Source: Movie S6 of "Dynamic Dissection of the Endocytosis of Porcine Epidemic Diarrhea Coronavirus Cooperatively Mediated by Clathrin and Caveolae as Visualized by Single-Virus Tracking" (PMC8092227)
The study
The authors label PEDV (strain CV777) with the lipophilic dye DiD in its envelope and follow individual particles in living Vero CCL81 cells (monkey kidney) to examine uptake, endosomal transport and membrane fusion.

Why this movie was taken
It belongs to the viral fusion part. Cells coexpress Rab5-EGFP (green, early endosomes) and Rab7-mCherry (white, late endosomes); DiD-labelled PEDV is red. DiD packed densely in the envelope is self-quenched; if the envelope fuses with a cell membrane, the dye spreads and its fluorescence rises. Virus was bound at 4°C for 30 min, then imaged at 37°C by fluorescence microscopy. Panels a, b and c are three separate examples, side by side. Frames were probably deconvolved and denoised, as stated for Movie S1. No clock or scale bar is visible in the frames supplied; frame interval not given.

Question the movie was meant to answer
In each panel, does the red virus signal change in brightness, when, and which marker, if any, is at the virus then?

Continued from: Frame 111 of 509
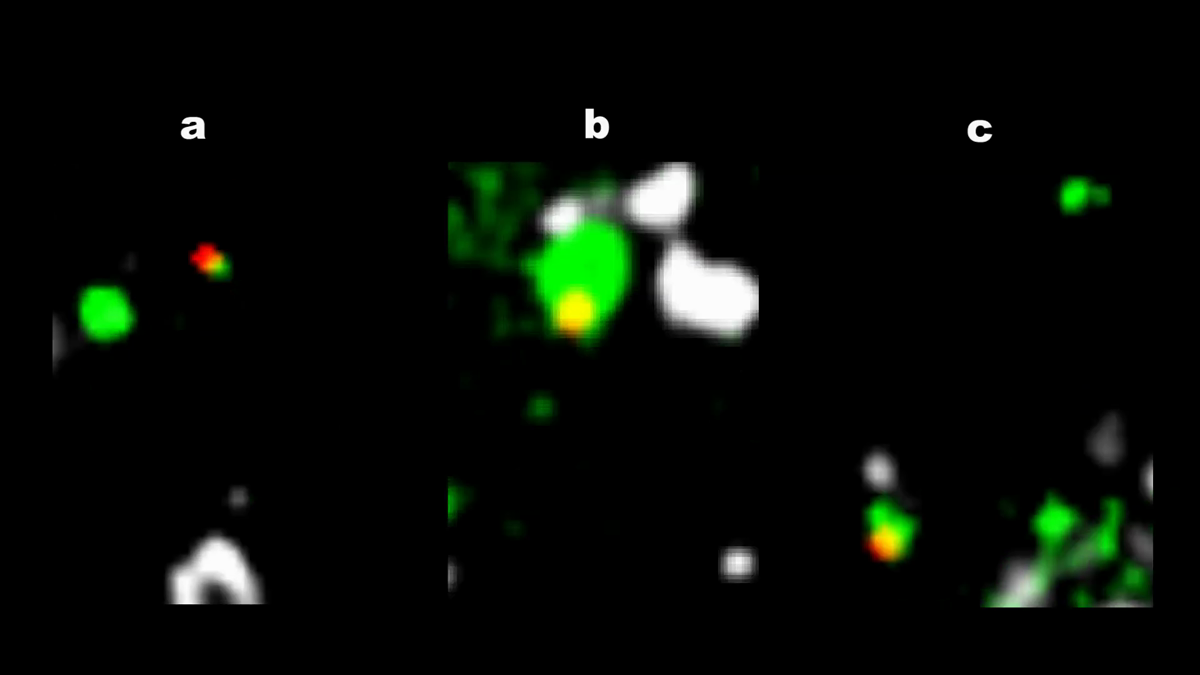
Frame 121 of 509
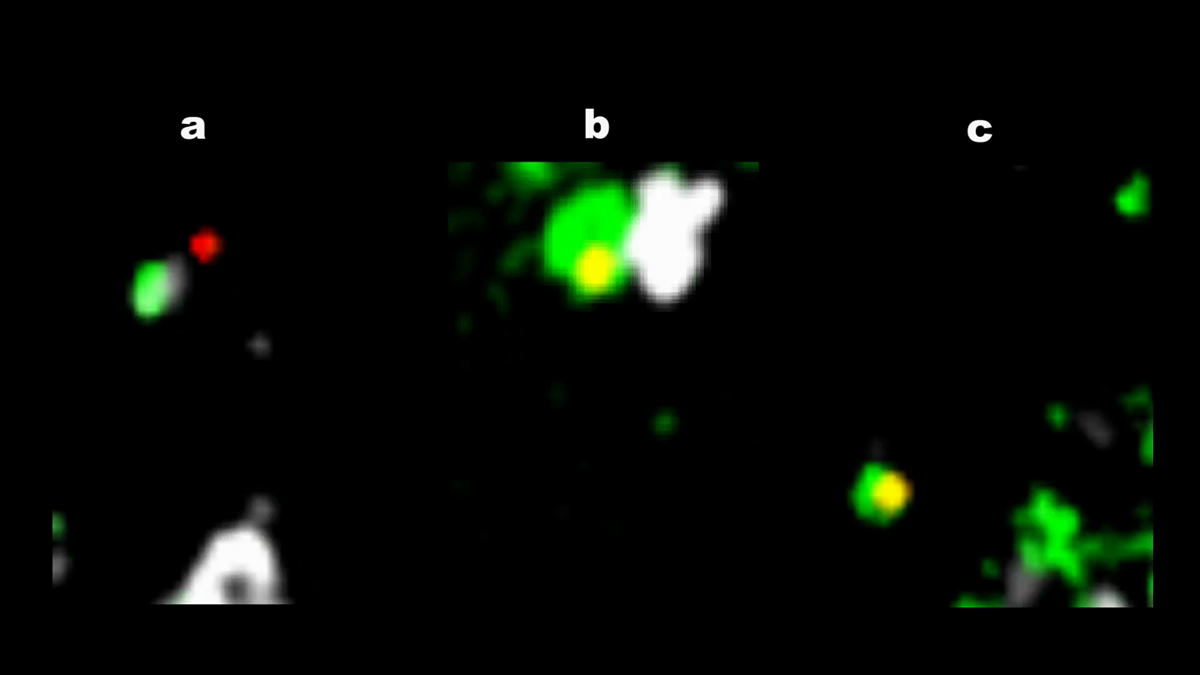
In panel b, the late endosome's linked bodies come back together, so the narrow neck I described did not lead to lasting division. They first form a continuous, bent strand along the early endosome, then shorten into a compact, lobed body pressed against its side. This reversibility fits an elastic tubule or clustered vesicles. The virus stays with Rab5: DiD briefly projects beyond the Rab5 edge, then lies within it again, so the particle probably moved near the rim or the endosome changed shape around it.

In panel a, the small Rab5 patch shrinks to a sliver on the virus and disappears, which argues against stable capture in a Rab5 carrier. The larger Rab5 endosome approaches, and a Rab7 vesicle comes to overlap its virus-facing side, perhaps by docking or early Rab exchange, but the virus remains separate.

In panel c, the Rab7 vesicle leaves while DiD and Rab5 stay joined and overlap more fully. Rab5 fades and recovers. DiD brightens by about a third over its recent level, its highest so far, but too little and too briefly to call dequenching. DiD in a and b shows no rise.

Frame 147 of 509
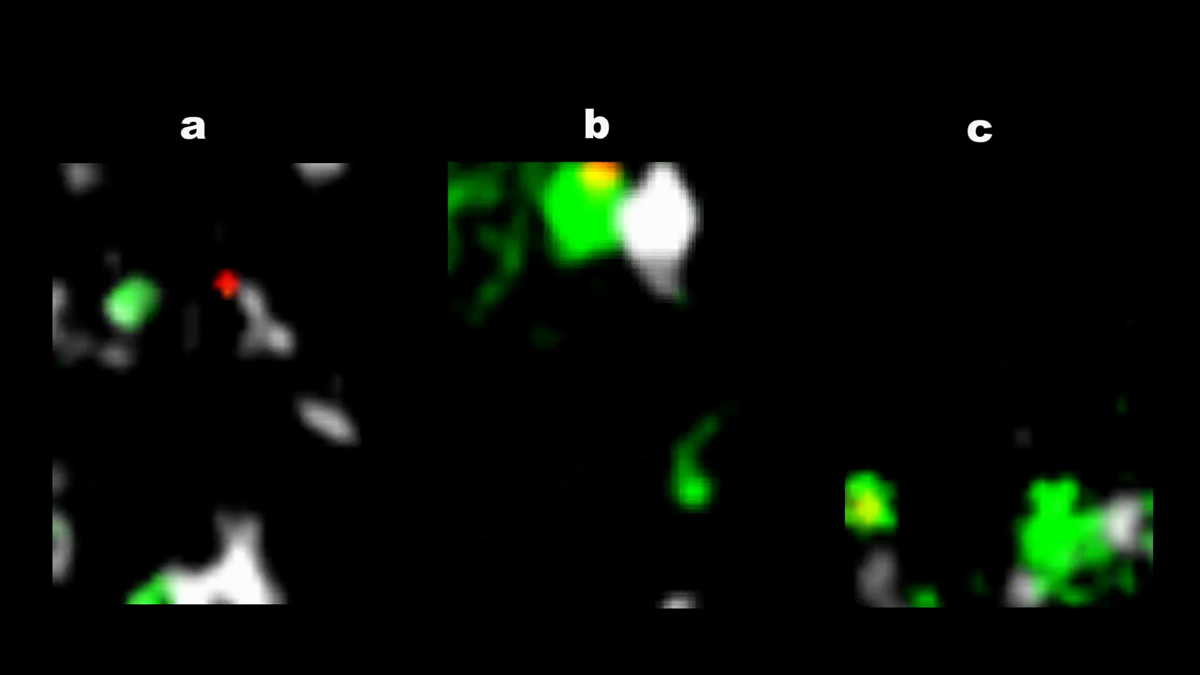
In panel a, a Rab7 vesicle now engages the virus for longer than any earlier contact. The Rab7 part of the mixed endosome first touches the particle, then separates from its Rab5 partner and stays beside the virus, changing between a compact and an extended shape. That separation favours two docked vesicles over Rab exchange. DiD remains at the Rab7 vesicle's tip or edge, so this is probably docking, not proven entry. Weak Rab5 overlaps the virus briefly, then disappears. DiD falls to about a third midway and recovers only partly, the opposite of dequenching; Rab7 overlap explains some of the loss but not its lowest point, so the particle probably also moved in depth.

In panel b, the virus moves between sites within its early endosome: to the Rab7 interface, back toward the centre, then abruptly to the end farther along as the endosome itself shifts. Motion in the lumen, along the rim, or endosome rotation could explain this. Rab7 again receives no virus.

In panel c, DiD slips to the outer side of Rab5, then overlaps it again, while a Rab7 strand approaches. The view clips the virus in b and c, so their DiD brightness is unreliable; no fusion is evident.

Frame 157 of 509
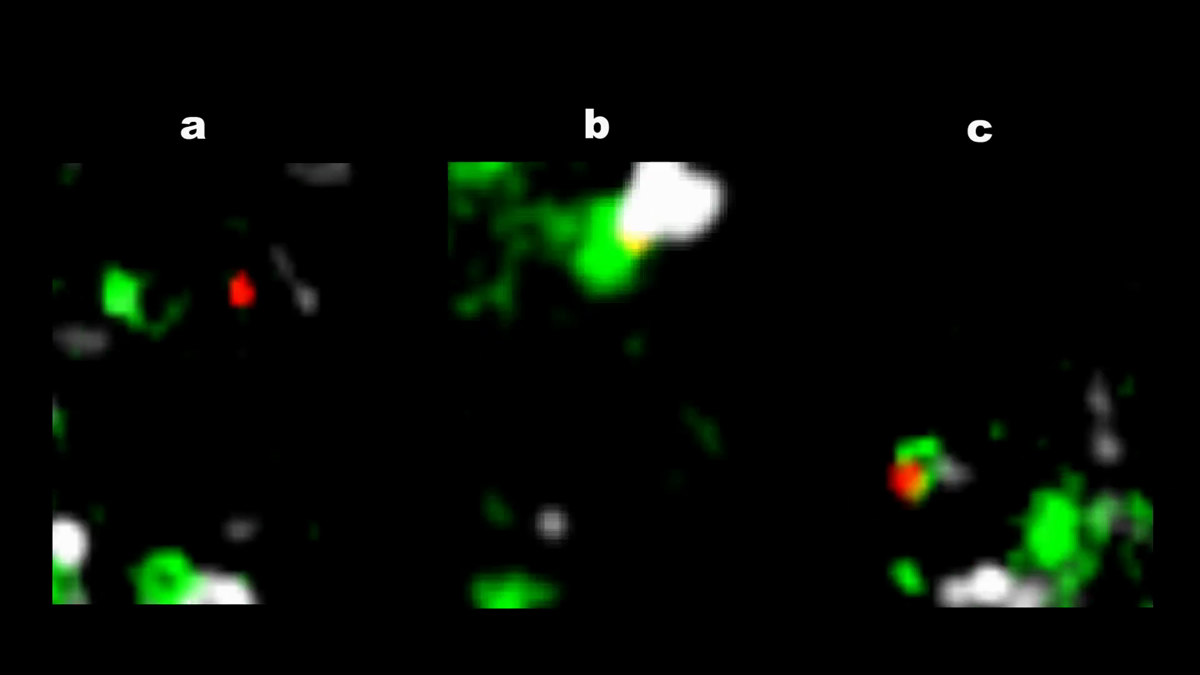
In panel b, the early endosome again presents the virus to the late endosome. DiD moves from the far end to the Rab7-facing side, at first well within Rab5, then at the three-way junction as the Rab7 body shifts over it. The Rab5 domain narrows where Rab7 overlaps it, so the smaller DiD spot is probably masked. This could precede handover, but the virus reached this interface before and went back.

In panel c, DiD first sits centrally in a dim Rab5 patch, then at the outer edge of a stronger, curved one, while a small Rab7 vesicle touches the opposite side. With the virus fully in view, DiD about doubles at the end. That only returns it to the level it reached briefly before the view clipped it, so it is within this particle's own range, and a focus change could explain it; it would have to persist to count as dequenching.

In panel a, the Rab7 vesicle pulls away and thins, leaving the virus behind, so that longer engagement was docking without capture. DiD recovers to its usual level.

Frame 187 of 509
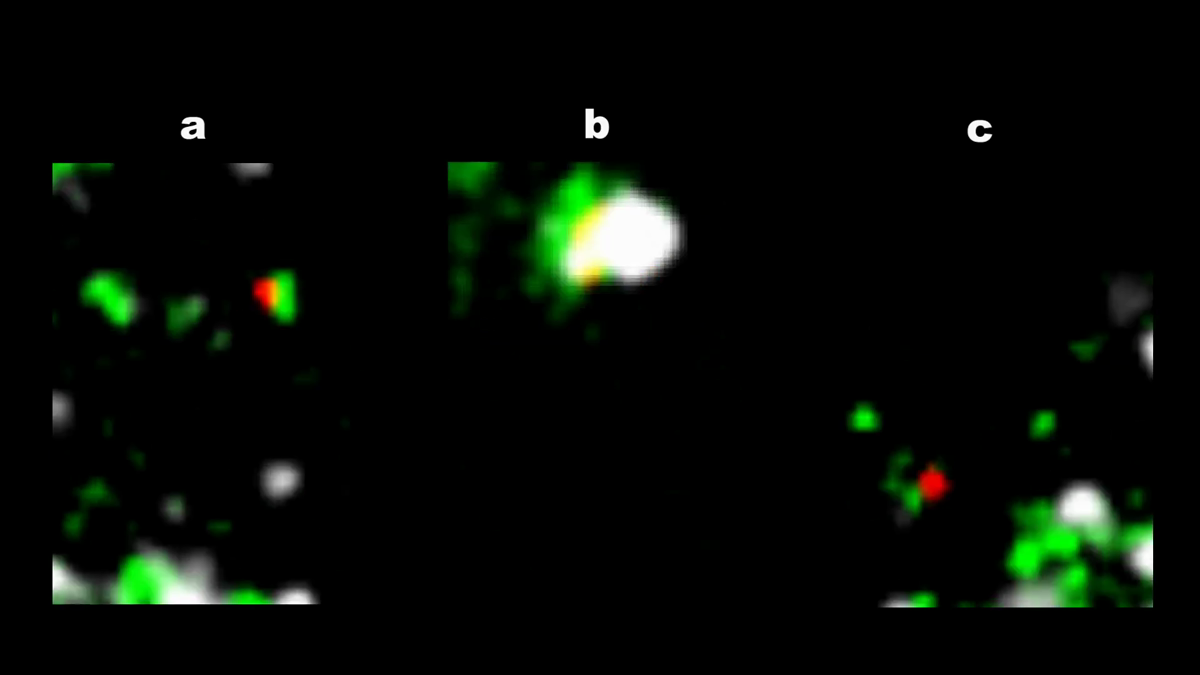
In panel b, the virus gives the strongest candidate for membrane fusion so far, at the contact between its Rab5 early endosome and the Rab7 body. DiD enlarges abruptly, between two successive images near frame 166, and stays enlarged through four images while the endosomes shift, averaging about 1.8 times its usual unmasked signal. It exceeds every earlier image in which Rab7 left it uncovered, so unmasking cannot explain the rise, although Rab7 does draw back. DiD later extends beyond Rab5 along the Rab7 face, as expected if dye were spreading into an endosomal membrane. At the end Rab7 slides over it, leaving DiD at two separate places along the Rab5 side. This late shrinkage is therefore probably masking, and Rab7 overlap does not yet prove handover.

In panel c, DiD dims by half, recovers, then drops again to a compact spot, while Rab5 weakens to fragments beside it. Such twofold swings are this particle's flicker, so its earlier brightening was not dequenching.

In panel a, Rab5 overlaps the virus intermittently, then forms a strong crescent against it, its clearest early-endosome engagement yet, without a sustained DiD rise.

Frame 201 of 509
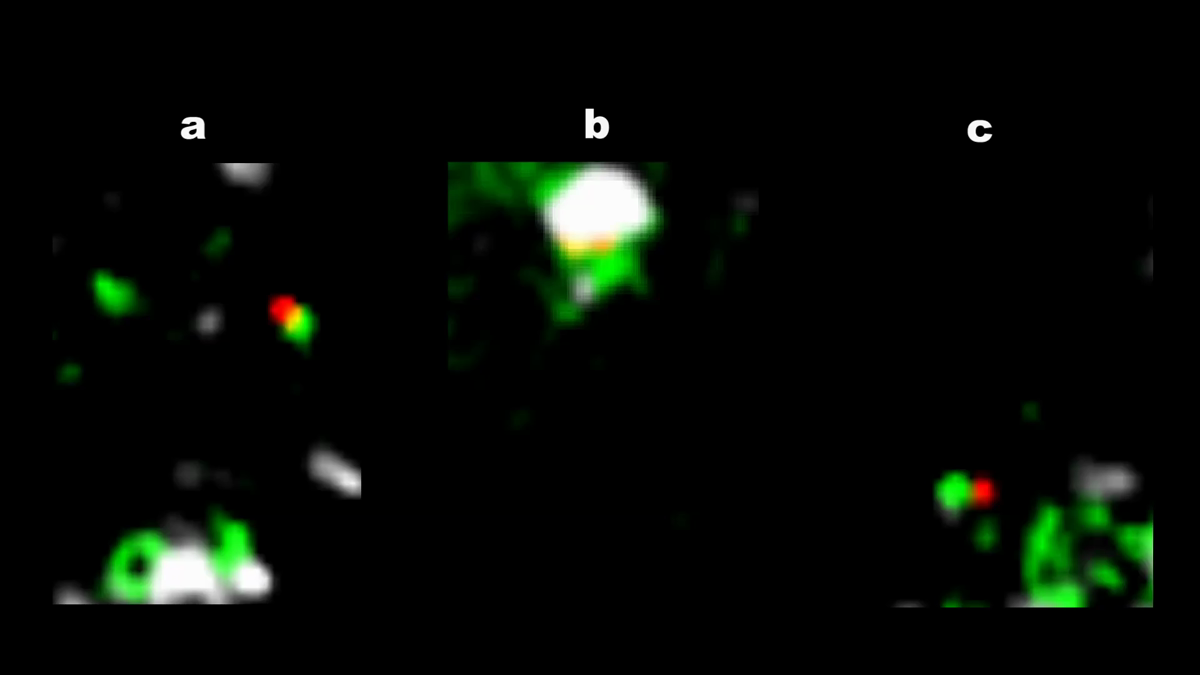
In panel b, the early endosome and the Rab7 body stay pressed together, and DiD now keeps to their contact. DiD is nearly hidden at first, with only traces at opposite edges of the Rab7 body. As that body shifts, DiD reappears as a broad patch against Rab5, then flattens into a band with two brighter parts along the interface. Signal at separated points is hard to explain with one compact particle, so this modestly supports dye spread in an endosomal membrane. The bright Rab7 signal still masks DiD, however, so its true brightness and any handover remain unresolved.

In panel a, Rab5 stays joined to the virus throughout, briefly stretching into a tail before becoming compact again. This is longer and firmer than the earlier contacts and suggests stable early-endosome attachment or delivery, with Rab7 separate.

In panel c, the virus moves inward as Rab5 regathers from fragments into a compact endosome beside it. The earlier weakening was therefore not lasting Rab5 loss. DiD ends smaller, and neither a nor c shows sustained dequenching.

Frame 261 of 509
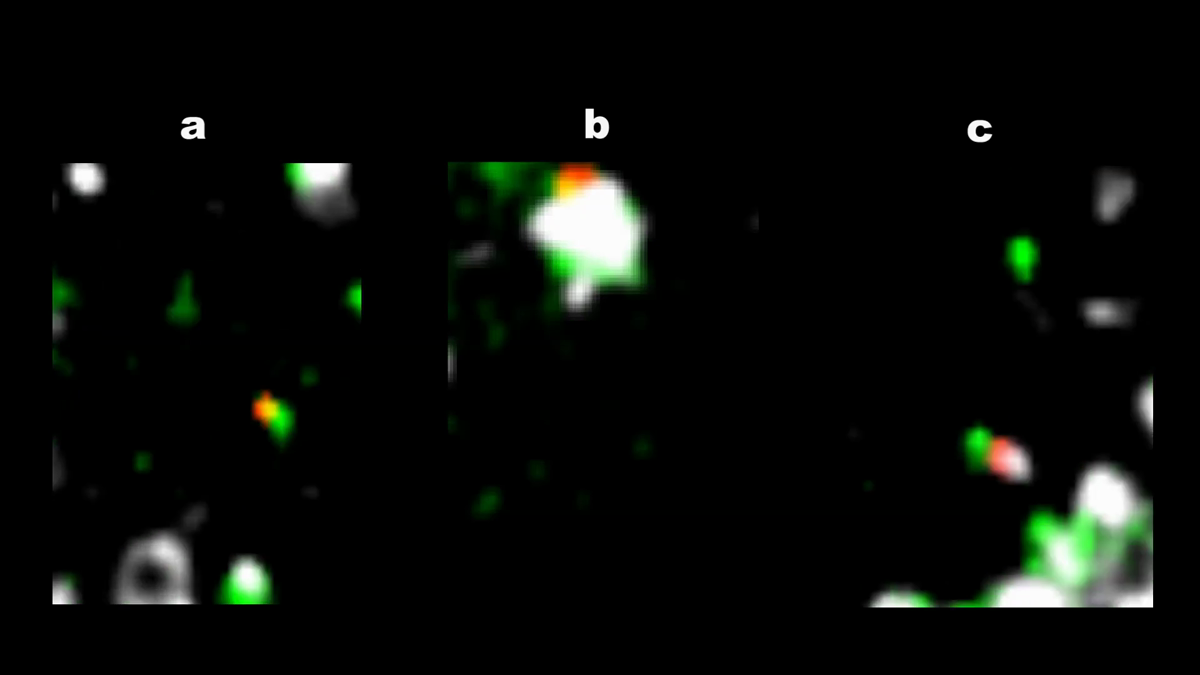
In panel c, the cell brings the virus into its closest engagement yet with a late endosome. DiD first lies well inside its Rab5 endosome, which supports delivery over edge tethering. The pair then runs in toward the endosome cluster, where Rab5 breaks into fragments. The virus moves back out briefly without either Rab, and then Rab5 and a Rab7 vesicle both join it. At the end DiD overlaps Rab7 while Rab5 stays on its other side. This could be the start of handover or Rab exchange, but docking is still possible. DiD dims as Rab7 arrives and recovers only partly, probably because Rab7 covers some of it, so it shows no fusion.

In panel a, the virus travels steadily with Rab5 toward the larger endosomes, overlapping it almost fully midway, which strengthens stable early-endosome association. A Rab7 vesicle comes up to it and leaves, without a sustained DiD rise.

In panel b, DiD switches to the far side of the Rab7 body, still overlapping Rab5 but cut off by the edge of the view, so my view that it keeps to the earlier interface no longer holds. That image, at 206, is the panel's last and is then held, so its fusion candidate stays unresolved.

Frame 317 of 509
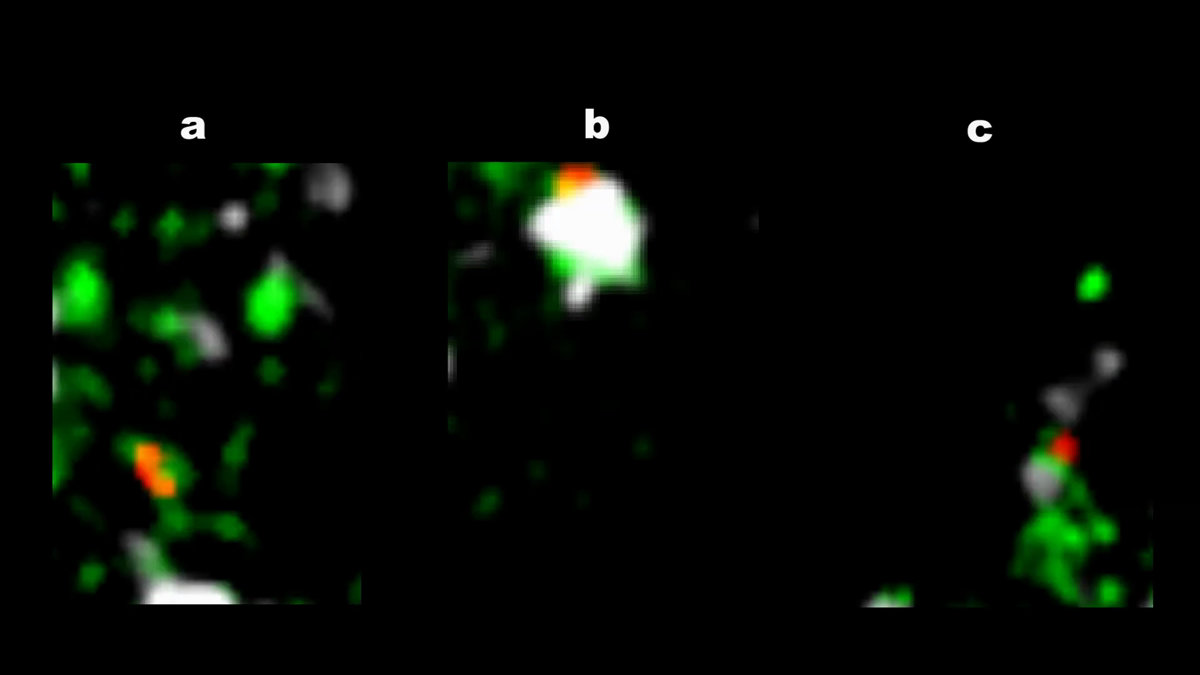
In panel a, the cell now gives the clearest fusion candidate so far, at a Rab5-positive early endosome. DiD keeps its usual size until 281, then more than doubles by the next image, at 286, and stays enlarged. The same step carries the particle inward by its largest shift, with Rab5 attached, and brings it against a bright Rab7 vesicle; a faint Rab7 spot had touched it just before. The Rab7 vesicle is clear of it again soon afterwards, while Rab5 stays and DiD remains high. Rab5 is therefore the lasting partner, but the onset coincides with Rab7 contact, so a role for the late endosome cannot be excluded. DiD ends as an elongated, two-lobed patch within weaker Rab5, as expected if dye were spreading into the endosomal membrane. A change in depth during the move, or a second particle, could also explain the step, although no separate DiD spot is visible nearby.

In panel c, the virus loses most of its Rab5 while a small Rab7 vesicle stays beside it, then reaches the edge of the endosome cluster. Brief Rab7 overlap does not last, so handover remains unproven, and DiD stays compact, without a sustained rise. Panel b remains a held image.

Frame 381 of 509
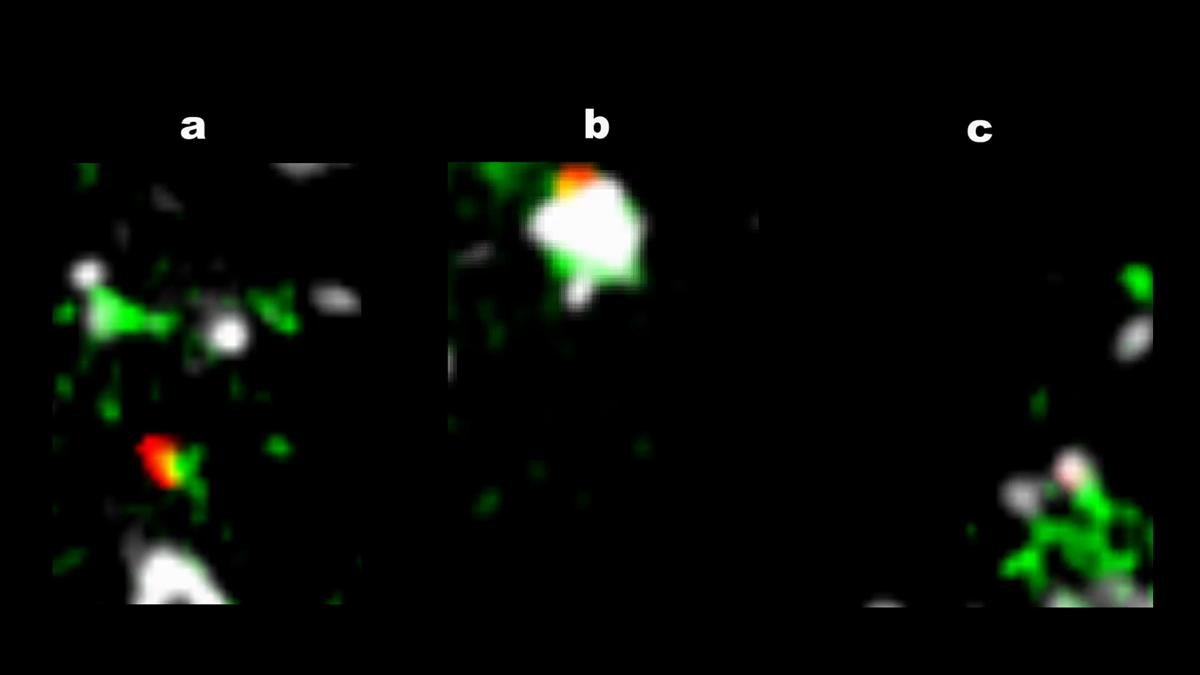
In panel c, the cell repeatedly brings the virus into and out of a late-endosome compartment. The particle stays at one Rab7 vesicle, which covers it almost completely at 331, lies beside it at 336 with mixed Rab5 and Rab7 signal, and partly covers it again at 341. DiD then sits at the vesicle's end, overlaps a small Rab5 patch between two Rab7 vesicles, and finishes within a Rab7 spot touching an arm of the Rab5 cluster. Because the earlier near-complete overlap reversed within one image, this last one is probably docking or overlap in depth again, though handover remains possible. DiD is high whenever Rab7 is off it and low whenever Rab7 is on it, so these changes are mainly masking and not dequenching.

In panel a, DiD peaks at 321 and then stays at about two and a half times its level before the step. It changes shape from image to image, with Rab5 on one side and no Rab7 contact. Persistence through changing shapes supports spread in an early-endosome membrane over a second particle, without proving it. The panel's last image, at 331, is then held, as b's already is, so persistence cannot be tested further.

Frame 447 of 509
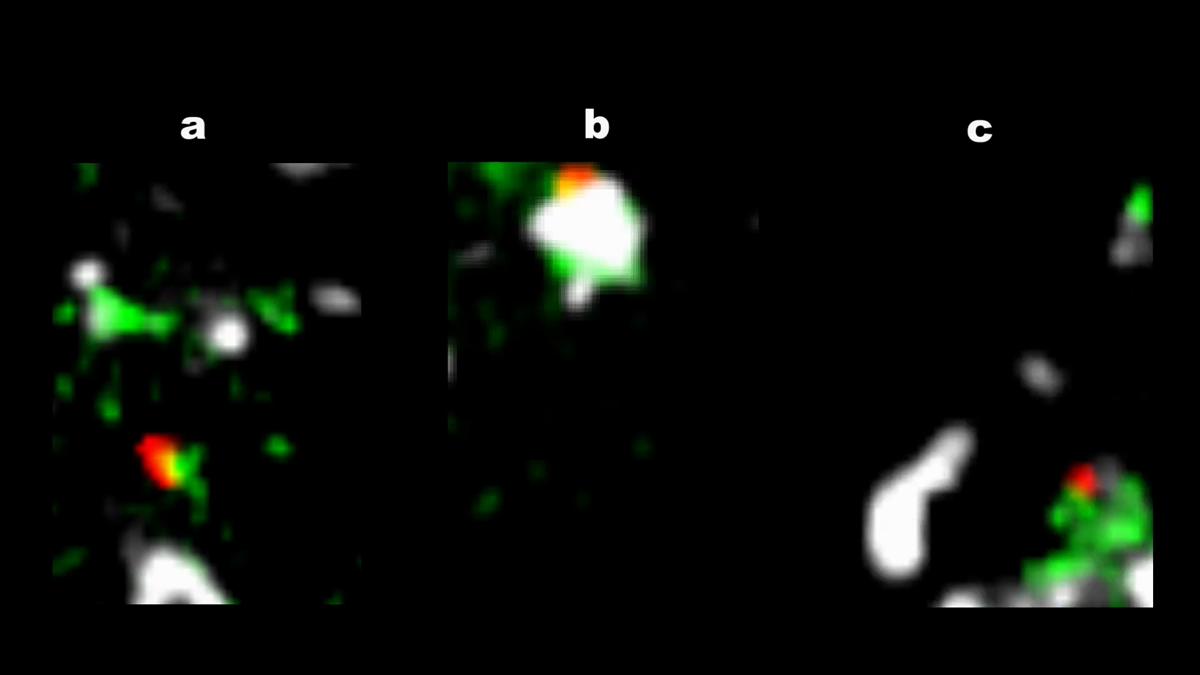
In panel c, the virus does not stay in the late-endosome vesicle that seemed to take it. DiD soon lies outside the bright Rab7 body, beside the Rab5 cluster. It then moves away along a chain of small Rab7 vesicles and returns to the cluster with a faint Rab7 vesicle at its side. Merging with a late vesicle therefore looks less likely than docking or overlap in depth. The virus probably remains at a mixed early–late contact site: DiD overlaps Rab5 strongly near the end, then sits at its edge, with Rab7 still adjacent.

Once back at the Rab5 cluster, DiD roughly doubles and stays larger for three images, from 431 to 441, then falls back to a small spot at 446. This is the panel's clearest late rise, and it comes while Rab5 is at the virus and Rab7 is only faint. It is no brighter than this particle was in its first Rab5 endosome, however, and it does not last, so a change in depth explains it as well as dequenching does, and it does not establish fusion.

A large Rab7 compartment enters from the opposite side and extends an arm toward the cluster, without reaching the virus. Panels a and b remain held images.

